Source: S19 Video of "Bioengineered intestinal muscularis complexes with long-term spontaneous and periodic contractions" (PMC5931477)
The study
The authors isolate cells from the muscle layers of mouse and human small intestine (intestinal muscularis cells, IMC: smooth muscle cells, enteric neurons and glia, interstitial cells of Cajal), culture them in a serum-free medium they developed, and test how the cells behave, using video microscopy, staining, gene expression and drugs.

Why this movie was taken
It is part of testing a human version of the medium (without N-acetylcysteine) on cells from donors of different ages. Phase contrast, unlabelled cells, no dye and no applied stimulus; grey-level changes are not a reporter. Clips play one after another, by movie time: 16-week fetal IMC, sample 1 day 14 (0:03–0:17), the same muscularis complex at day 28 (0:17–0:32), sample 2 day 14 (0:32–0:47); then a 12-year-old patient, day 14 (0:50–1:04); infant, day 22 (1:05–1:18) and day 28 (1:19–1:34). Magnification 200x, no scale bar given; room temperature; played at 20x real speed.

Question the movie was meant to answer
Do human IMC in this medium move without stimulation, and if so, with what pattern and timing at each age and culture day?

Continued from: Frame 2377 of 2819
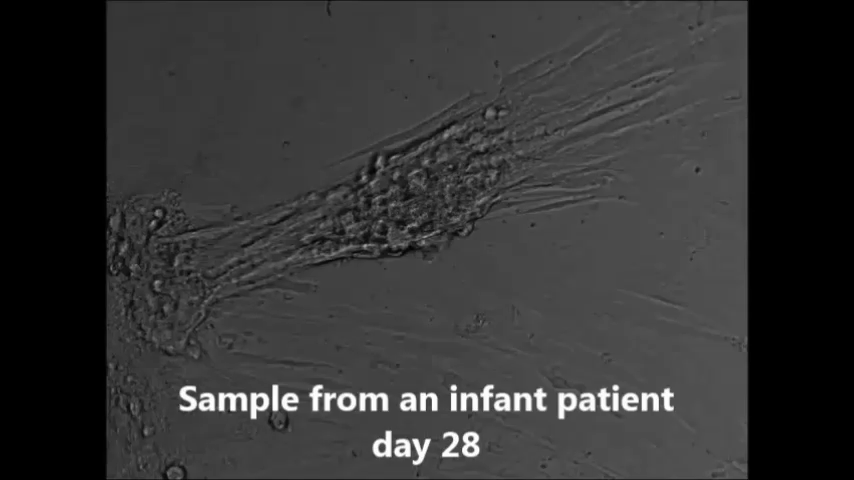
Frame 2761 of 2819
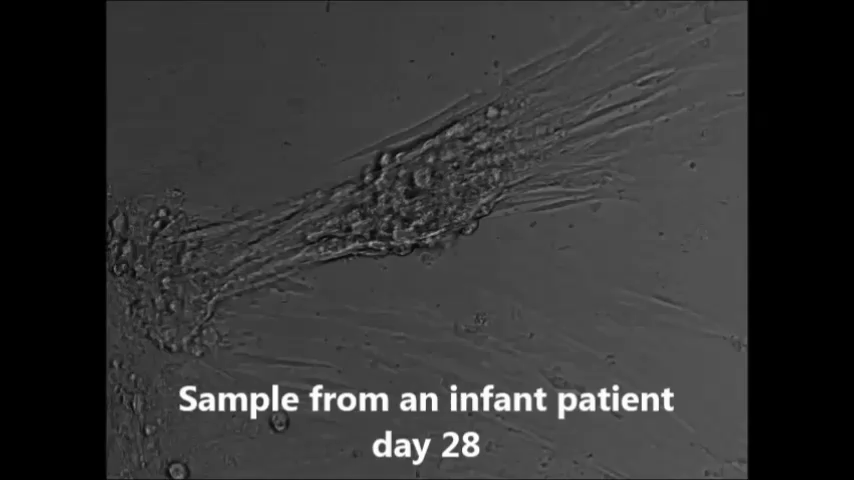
The infant band at day 28 contracts twice without a stimulus, and these are the largest movements in the movie so far. The first begins about 11 seconds into the clip and the second about two and a half minutes after it. In each, within several seconds the crowded middle shortens by roughly a sixth along its axis: its neck side slides far toward the fan while its fan side moves much less. The neck travels almost as one piece, without visibly lengthening, and the near cells of the second cluster are dragged at least as far as the neck. The fan side reaches its farthest point about 10 seconds after the neck side. Most of the movement reverses within half a minute, and the rest fades over another minute or two, while background marks hold still.

The expected tug on the neck is therefore seen, and the neck works like a stiff tendon, passing the pull to the softer cluster. The outer fan barely moves, probably because it is firmly anchored. Aligned muscle-like cells probably shortened together, perhaps through gap junctions, and the stretched cluster pulled them back. The later peak at the fan side, repeated in both contractions, may mean that shortening spreads along the band. Two similar contractions give one interval, which neither proves a regular rhythm nor identifies a pacemaker.

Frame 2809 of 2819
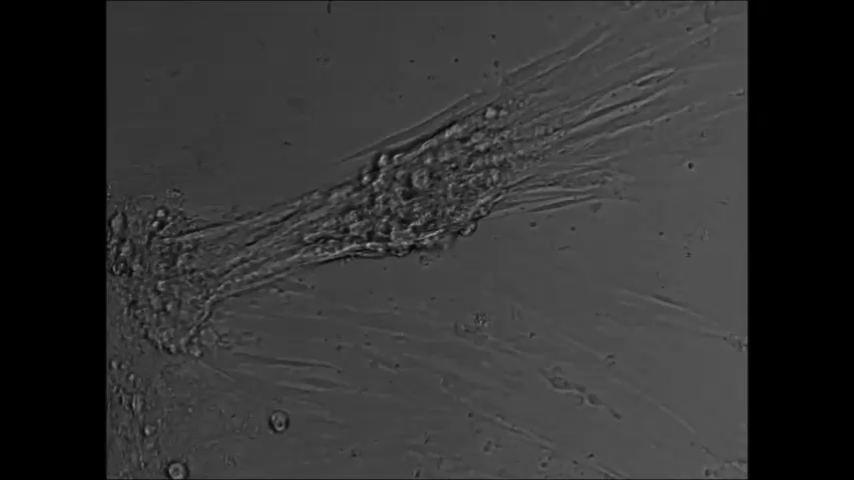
The infant band is in the last, slow part of its relaxation through these 30 seconds or so. Its crowded middle and neck creep a little farther back toward the second cluster, and no new contraction begins. That fits the two and a half minutes that separated the previous pair. The slow tail suggests that tone falls gradually, or that the stretched tissue recoils viscously, after most of the shortening has gone.

Human jejunal muscle shows about 6 to 7.5 slow waves per minute (PMC3422293). The fetal cultures reached about half that pace, which room temperature might explain, but this band contracts only about once in two and a half minutes. Weak coupling, few or immature pacemaker cells, or slow recovery between contractions could add to the delay.

With the caption gone, thin, elongated cells appear spread below the band, and they show no sign of a pull. The movie thus shows unstimulated contraction in every culture filmed: regular in the fetal samples, sparser after birth. It cannot separate age from donor or culture time.

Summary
Gut muscle shortens when calcium entry activates actomyosin; in the intact intestine, interstitial cells of Cajal pace it and enteric neurons modulate it. Here human muscle-layer cells had formed clusters anchored by elongated cells, which let force spread and stretched neighbours pull back. Phase contrast cannot identify the cell types.

Every culture contracted and relaxed without a stimulus. Fetal sample 1 beat about every 18 seconds at day 14 (0:03–0:17) and every 19 at day 28 (0:17–0:32). Fetal sample 2, an aligned band, shortened along its axis, usually every 15 to 18 seconds, with one 40-second pause (0:32–0:47). The 12-year-old's sparse network relaxed from an initial contraction and then contracted twice around its hub, about 90 seconds apart (0:50–1:04). The infant's rounded mass made small contractions 50 to 67 seconds apart at day 22 (1:05–1:18). The infant's band at day 28 shortened strongly twice, about two and a half minutes apart, dragging its neck and the second cluster (1:19–1:34). After birth, a pull of seconds was followed by a return of half a minute or more.

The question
Yes, human IMC move without applied stimulation at each age and culture day filmed. Fetal cultures beat regularly, at about 3.4 per minute (sample 1, day 14, frames 91–531), 3.2 per minute (day 28, frames 541–976) and, apart from the pauses, 3.6 per minute (sample 2, frames 991–1426). Sample 1's intervals varied by only about a second. Postnatal cultures were slower: about one per minute in the infant at day 22 (near frames 2033, 2133, 2233 and 2308), one per two and a half minutes at day 28 (near frames 2394 and 2622), and at 12 years two contractions 90 seconds apart (near frames 1726 and 1859) after a longer rest.

The fetal mound drew together as a whole, the bands shortened along their axes, and the 12-year-old's contraction stayed around its hub. Two or a few contractions do not establish a regular postnatal rhythm. Donor age, individual, culture day and cell density are confounded, and movement does not identify the pacemaker.

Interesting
1. When fetal sample 2 paused, a weak movement appeared near the time of the missing beat toward its crowded end but hardly at its splayed end, and the next full beat was strong. This may be a pacemaking impulse that failed to spread. Confidence is low, since it happened once. Calcium imaging along the band, with and without a gap-junction blocker, would test it.

2. When the infant band shortened, its neck moved almost as one piece and the second cluster was dragged along, while the outer fan stayed put and the fan side peaked about 10 seconds late. The neck probably acts as a stiff link between clusters. Confidence is moderate for mechanical coupling and low for spread of activation along the band. Laser-cutting the neck should free the cluster; calcium imaging would show whether activation travels.

3. Fetal cultures of very different shape beat at nearly the same pace, about half that of human jejunal slow waves (PMC3422293), whereas postnatal cultures were several times slower. Fetal cells may keep more pacemaking activity, or connect better. Confidence is low with so few donors. Filming more donors at matched density, day and body temperature, then staining for KIT and neuronal markers, would test it; since contractions at 13 to 15 fetal weeks persist with neurons silenced (PMC10170115), the fetal beat should survive tetrodotoxin.

